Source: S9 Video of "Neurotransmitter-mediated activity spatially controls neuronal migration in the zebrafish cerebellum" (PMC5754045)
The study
The authors film tegmental hindbrain nuclei neurons (THNs) in living zebrafish embryos and test whether neurotransmitters and membrane polarization affect their migration. Earlier work described these neurons as arising at the upper rhombic lip, reaching the midbrain-hindbrain boundary (MHB) and following it ventrally.

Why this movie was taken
It is part of the tests of the glycine system. Four panels, left to right, each a separately recorded embryo: control; glycine (10 mM in the medium); GlyRa1 wt (THNs overexpressing the normal glycine receptor alpha1 subunit); GlyRa1 Y226F (THNs overexpressing a point mutant thought not to bind glycine). Greyscale is fluorescence in THNs driven by the atoh1a promoter: GFP in the first two panels; in the last two, label from the expression construct (which fluorophore is shown is not stated). Coloured dots mark individual cells. Embryos, about 27-34 h post fertilization, lie laterally; confocal stacks every 10 min for 4 h. Clock h:min; scale bar 25 µm.

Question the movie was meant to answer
Does added glycine, or overexpression of either receptor subunit version, alter THN migration compared with control, and if so how?

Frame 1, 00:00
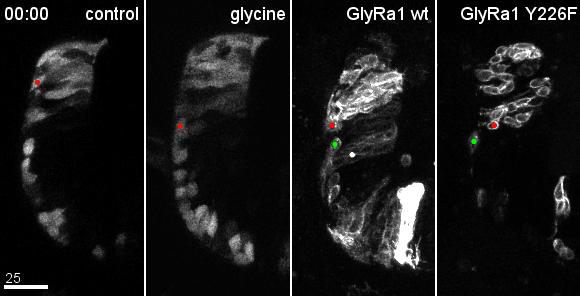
Tegmental hindbrain neurons are born from atoh1a-expressing progenitors of the upper rhombic lip. Earlier work shows that they leave this dorsal epithelium, reach the midbrain-hindbrain boundary and follow it ventrally. Glycine receptors are ligand-gated chloride channels. In many immature neurons chloride is high inside, so opening them depolarizes the cell. These neurons, however, begin weak expression of the chloride exporter KCC2 once they reach the ventral boundary, after about 28 h, which would turn the same current hyperpolarizing (PMC6132429). The sign of the current is not measured here. Bath glycine tests excess ligand, wild-type GlyRa1 tests greater receptor capacity, and Y226F asks whether any receptor effect needs glycine binding.

The route is already occupied in control and glycine embryos: a dense dorsal rhombic lip population continues into a file of compact cells along the boundary, with groups at its ventral end. The treated embryo's stream looks fuller, but starting stage could explain that. In the GlyRa1 wt embryo, outlined, elongated cells pack the lip, and fainter cells span the wall more ventrally, probably neuroepithelial. The Y226F embryo has sparser labelled cells, probably from mosaic expression; its more ventral marked cell is spindle-shaped, with a thin process apparently extending ventrally, as expected of a migrating neuron. Most marked cells sit near the exit from the lip, a useful starting point, but speed and direction cannot yet be judged.

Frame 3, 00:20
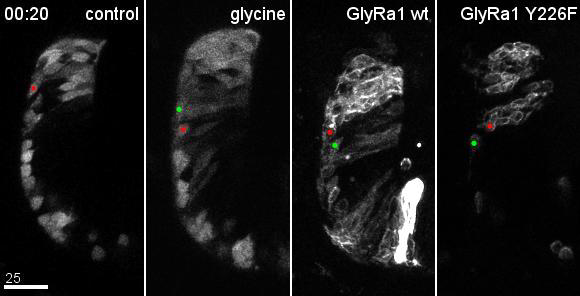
The neurons have hardly begun to leave the lip, and over this first 20 min their steps are only a few micrometres. The marked control cell stays put for 10 min, then slips roughly 4 µm ventrally, and compact cells now occupy the gap above the control's ventral group, so the stream there is probably advancing. In glycine, the first marked neuron moves about 3 µm; a second, just dorsal to it, is marked from 00:10 and shifts ventrally by about 4.5 µm in the last 10 min, the largest step here.

With wild-type GlyRa1, the cell at the lip exit advances about 4 µm, nearly all in the first 10 min, while its ventral neighbour barely moves. In Y226F, the marked lip cell shifts mainly toward the boundary, and the more ventral neuron keeps its thin, ventrally directed process while its body moves only about 1 µm. That suggests a leading process already laid along the route ahead of a nearly stationary soma.

Steps this small could include tissue drift. Between 00:00 and 00:10 the control and glycine embryos shift by about 2-3 µm, lip dorsally and ventral groups ventrally, and different cells come into view, so no treatment effect can be read yet. The far ventral Y226F cells that rounded and faded may simply have left the imaged planes.

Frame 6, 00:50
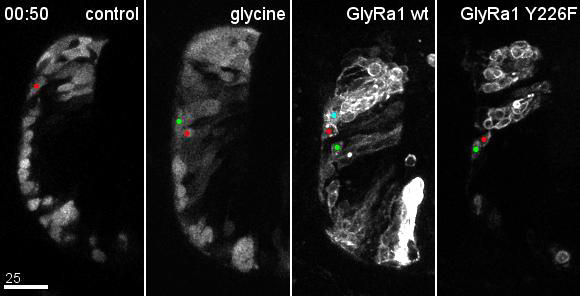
The neurons now differ in how readily they leave the lip. In Y226F, the marked lip cell detaches and enters the boundary stream, advancing about 8 µm in fairly even steps. It stretches as it goes and seems to keep a thin connection to the lip cells behind. The neuron ahead moves only about 4 µm, so the two now touch; its thin ventral process remains visible, which still fits a process leading the soma. In glycine, the dorsal marked neuron covers about 7 µm ventrally and closes on the slower one.

With wild-type GlyRa1, the marked cells, including one marked from 00:30, shift by 2 µm or less and stay near the lip exit. Stalling from extra receptor is possible, but the marked control cell also gained no ventral ground, slipping back about 2 µm, so its earlier step may have been drift.

Large round cells appear in the wild-type GlyRa1 lip from 00:40, probably progenitors rounding for division, though cell stress is possible.

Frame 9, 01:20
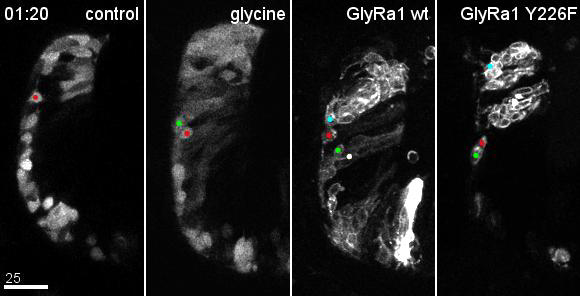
The control neuron now commits to the route, which suggests that leaving the lip is a pause followed by steady travel. It barely moves for 10 min, then advances about 3 µm in each of the next two intervals, ending as a compact cell clear of the lip. This exceeds its earlier wobble, so its slip back looks like a pause rather than failure to migrate.

In glycine, both marked neurons stall: they sit together, shifting about 1 µm or less. Excess ligand might slow them, perhaps by altering chloride flux and membrane potential, but the control paused too.

With wild-type GlyRa1, cells gain only about 1.5–3 µm, partly within drift, and stay near the lip. In Y226F, the pair advances about 3–4 µm and aligns end to end along the boundary. The trailing neuron's link to the lip is no longer visible as the gap widens, consistent with completed detachment. A dorsal lip cell is newly marked, so its movement cannot yet be judged.

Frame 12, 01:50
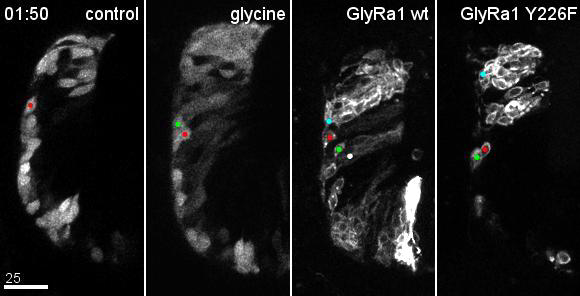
The marked control neuron keeps migrating while the marked glycine and wild-type GlyRa1 neurons rest. The control neuron advances about 5 µm in small steps and closes up on the file ahead, which supports continued travel after leaving the lip.

In glycine, both marked neurons stay put, moving about 1 µm or less and extending their stall to an hour, longer than the control's brief pause. The unmarked file ahead still slides about 2 µm ventrally, so the whole stream is not stopped. With wild-type GlyRa1, the three marked cells also shift by only 0-1.5 µm, within drift, after small gains in the previous half hour. Excess glycine or extra receptor could hold the membrane potential where it no longer supports soma movement, but neither voltage nor calcium is measured here, and the glycine pair has stalled since its two cells came close together, so contact could also hold it.

In Y226F, the lip cell marked at 01:20 slides about 6 µm toward the boundary and ventrally, mostly in the last 10 min, so cells with the mutant subunit can still leave. The ventral pair slows: the trailing neuron gains about 4 µm and the leader only 1 µm, so they now overlap obliquely. The leader still tapers ventrally, so it remains polarized while its soma pauses.

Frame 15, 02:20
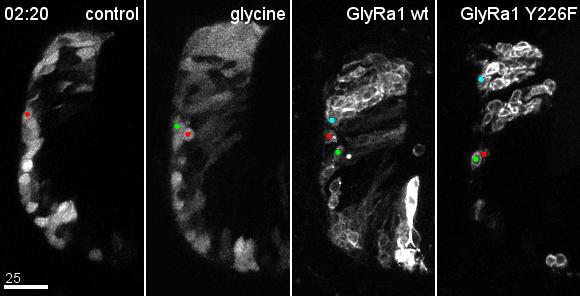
The control neuron keeps travelling and reaches the file, while a thin strand links it back to the lip. It gains about 5 µm ventrally in near-equal steps and joins the dorsal end of the boundary file. Its dorsal side tapers at 02:00, and by 02:10 a fine process spans the gap back to the lip. This could be a trailing process being stretched, since cells early in their migration are known to keep a connection with the lip, or the leading process of the next neuron out; at 02:20 only a short piece is in view.

In glycine, the marked pair shifts less than 2 µm, partly sideways, so its stall now lasts an hour and a half. The unmarked file ahead of it has moved about 7 µm ventrally over the same time, and another compact cell now appears in the gap between them, so migration in glycine is not blocked throughout. With wild-type GlyRa1, the three marked cells move by 2 µm or less without a common direction, which again suggests stalling near the lip.

In Y226F, the lip cell gains about 3 µm, mostly by 02:00, and the ventral pair only 1.5-3 µm. A faint cell farther along the route shifts by a similar 2 µm, so little of this is clearly migration. Its early lead is therefore slowing, and mutant cells also pause.

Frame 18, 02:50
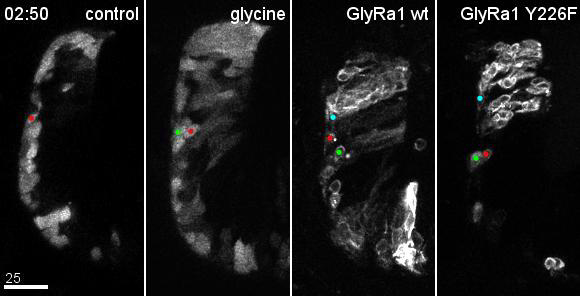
Neurons carrying the mutant subunit still migrate briskly out of the lip. In Y226F, the marked lip cell advances about 11 µm ventrally, in steps of roughly 5, 3.5 and 2.5 µm, while the lip group just ventral to it shows no comparable shift. It narrows and extends a thin process ventrally along the boundary, so the soma is probably following a leading process. The pair ahead gains no ventral ground, so pausing is local rather than embryo-wide.

The control neuron gains only 2-3 µm, mostly by 02:40. A slender cell now fills the gap behind it, so the strand seen there was more likely the next neuron's leading process than a trailing process of the marked cell.

In glycine, one stalled neuron moves about 3.5 µm ventrally while its partner shifts about 2 µm dorsally and away from the boundary; the pair therefore makes little joint progress. With wild-type GlyRa1, the three marked cells again shift by about 2 µm or less. This is consistent with slowing that needs a glycine-binding receptor, though one embryo per condition cannot establish it.

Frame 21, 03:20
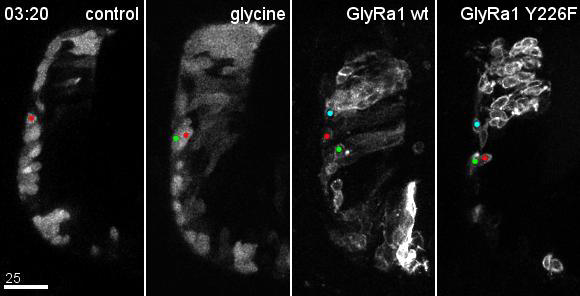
Neurons carrying Y226F still make the whole exit from the lip. The marked lip cell covers about 15 µm ventrally, in steps of roughly 3, 8 and 3.5 µm. By 03:20 a thin strand runs from its small oval body back toward the lip, where other cells now sit against the boundary; it may be a membrane tether stretched by the soma's surge or the leading process of one of those followers. A tapered, unmarked cell now lies just ahead, its tip nearly reaching the pair below, so it may be another neuron leaving. The pair itself gains only about 2 µm.

The control's marked neuron holds position behind the packed file, so normal travel includes a second pause; a small cell stays visible just dorsal to it. In glycine, both neurons shift 2-3.5 µm ventrally, one mainly in the last 10 min; their long stall is slow movement rather than a permanent block.

With wild-type GlyRa1, the marked cells sway about 5 µm away from the boundary and back between 03:00 and 03:20, as tissue shift would carry them, and end 1.5-2.5 µm farther dorsal with no ventral gain. The contrast with Y226F fits a ligand-dependent brake, but expression levels are not compared.

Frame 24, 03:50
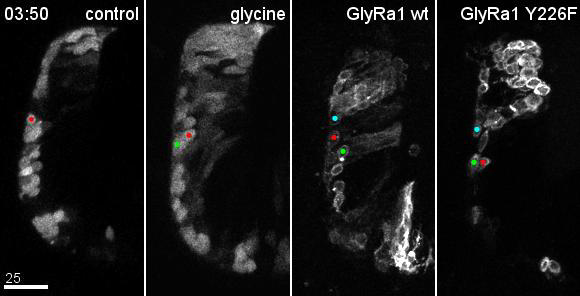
The mutant-subunit neurons now migrate as a queue rather than singly, and the front cells have slowed. In Y226F, the marked lip cell gains only about 3 µm after its surge, and the tapered neuron ahead and the pair below gain about 1-3 µm. Behind them, by 03:40, small oval cells line up on the boundary below the dorsal lip, with a thin strand reaching the marked cell. That arrangement favours a follower's leading process over a tether.

In glycine, one neuron creeps about 3.5 µm ventrally, all by 03:40, while its partner shifts only sideways. Compact cells become distinct just dorsal to them, so entry onto the route continues. The control neuron holds position behind the file, extending its pause.

With wild-type GlyRa1, the marked cells shift 2-4 µm away from the boundary along with a neighbouring cell, probably tissue drift. One gains about 3 µm ventrally, only reversing its earlier slip, so net progress stays minimal. This still fits a ligand-dependent brake.

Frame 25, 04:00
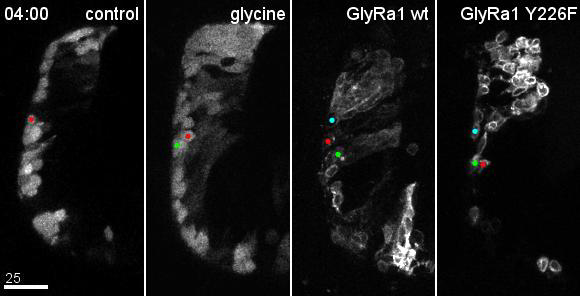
The migrating neurons end the recording mostly at rest on the route. The marked control and glycine cells shift by less than 1 µm, and the marked Y226F cells by 1.5 µm or less. In Y226F, an oval cell body is now distinct on the strand just dorsal to the marked lip cell, which supports a follower rather than a tether. The tapered neuron ahead now nearly touches the leading pair.

With wild-type GlyRa1, the marked cells shift 2-4 µm toward the boundary, with 1-2 µm of ventral movement. Unmarked cells below them shift sideways too, so tissue drift reverses the last shift.

Over four hours, the control cell and two Y226F neurons travelled between pauses, covering about 21 to more than 30 µm, and wild-type GlyRa1 cells hardly left the lip. The glycine pair split: one neuron gained only about 6 µm, whereas the other, despite a long mid-recording stall, gained about 25 µm, as much as the control. The wild-type result fits glycine receptor activation restraining migration, possibly through membrane potential, while added glycine gives no consistent slowing among these marked cells. Voltage, receptor levels and embryo-to-embryo variation are not measured here.

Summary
Tegmental hindbrain neurons leave the upper rhombic lip, join the midbrain-hindbrain boundary and follow it ventrally in bouts, the soma resting between advances. The control neuron pauses near the lip until about 01:00, travels until 02:20, reaches the file ahead and then mostly rests, netting about 21 µm. In glycine, the marked neurons advance early, stall from about 00:50 to 02:20, then one creeps on. Their net gains are about 6 and 25 µm, the latter including 9 µm in its first 20 min of marking, when its outline is faint. Unmarked glycine cells ahead keep sliding ventrally, about 7 µm during the stall, and more compact cells appear on the route. Neurons with wild-type GlyRa1 stay near the lip exit, gaining roughly 4-9 µm, partly drift. With Y226F, one lip neuron moves about 23 µm and another over 30 µm after 01:20, fastest at 02:20-03:20, whereas the leader gains about 13 µm. Unmarked cells farther ventral shift by 8-10 µm, so much of the leader's gain may be shared tissue movement, but not the lip neurons' exit. A thin process runs ventrally from the leader, so a leading process probably guides the soma. Glycine receptor chloride currents could set the membrane potential that permits these bouts; these neurons begin KCC2 expression at about this age, which would make the current hyperpolarizing (PMC6132429), but neither current nor voltage is measured here.

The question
Partly. Wild-type GlyRa1 gives the clearest slowing: its marked cells are still near the lip at 04:00, whereas the control neuron has joined the file by 02:20. Two Y226F neurons travel as far as the control or farther (00:00, 00:50, 03:20, 04:00), so slowing probably needs glycine binding rather than extra membrane protein alone. Added glycine is unresolved: both marked cells stall from 00:50 to 02:20 while the control covers 16 µm, yet one ends having moved at least as far as the control, and the control also pauses. With one embryo per condition, few marked cells, different starting positions, tissue drift and unmatched expression, the movie suggests restraint by receptor activation without proving it.

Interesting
1. Y226F neurons queue: the front pair slows from 01:20, and a tapered neuron nearly touches it by 04:00. Contact, or a local stop signal, could pace the stream. The queue is fairly clear; its cause is a guess. Ablating the leaders would test whether followers then overtake.

2. The control lip thins to a narrow band by 04:00, while the glycine lip stays broad and densely labelled. Glycine might retain cells there or alter progenitor output. Confidence is low, since stage, imaging plane and brightness differ. Photoconverting lip cells and counting departures in stage-matched embryos would test it.

3. The glycine stall begins as one marked neuron catches up with the other. The dorsal neuron covers about 11 µm in 40 min, then the two sit about one cell diameter apart from 00:50 and barely move for 90 min, although the file ahead draws away. Crowding or adhesion between the pair could therefore cause a pause that looks like a drug effect. The timing is clear; the cause is a guess. Comparing isolated and touching neurons in several glycine-treated and control embryos would separate the two.

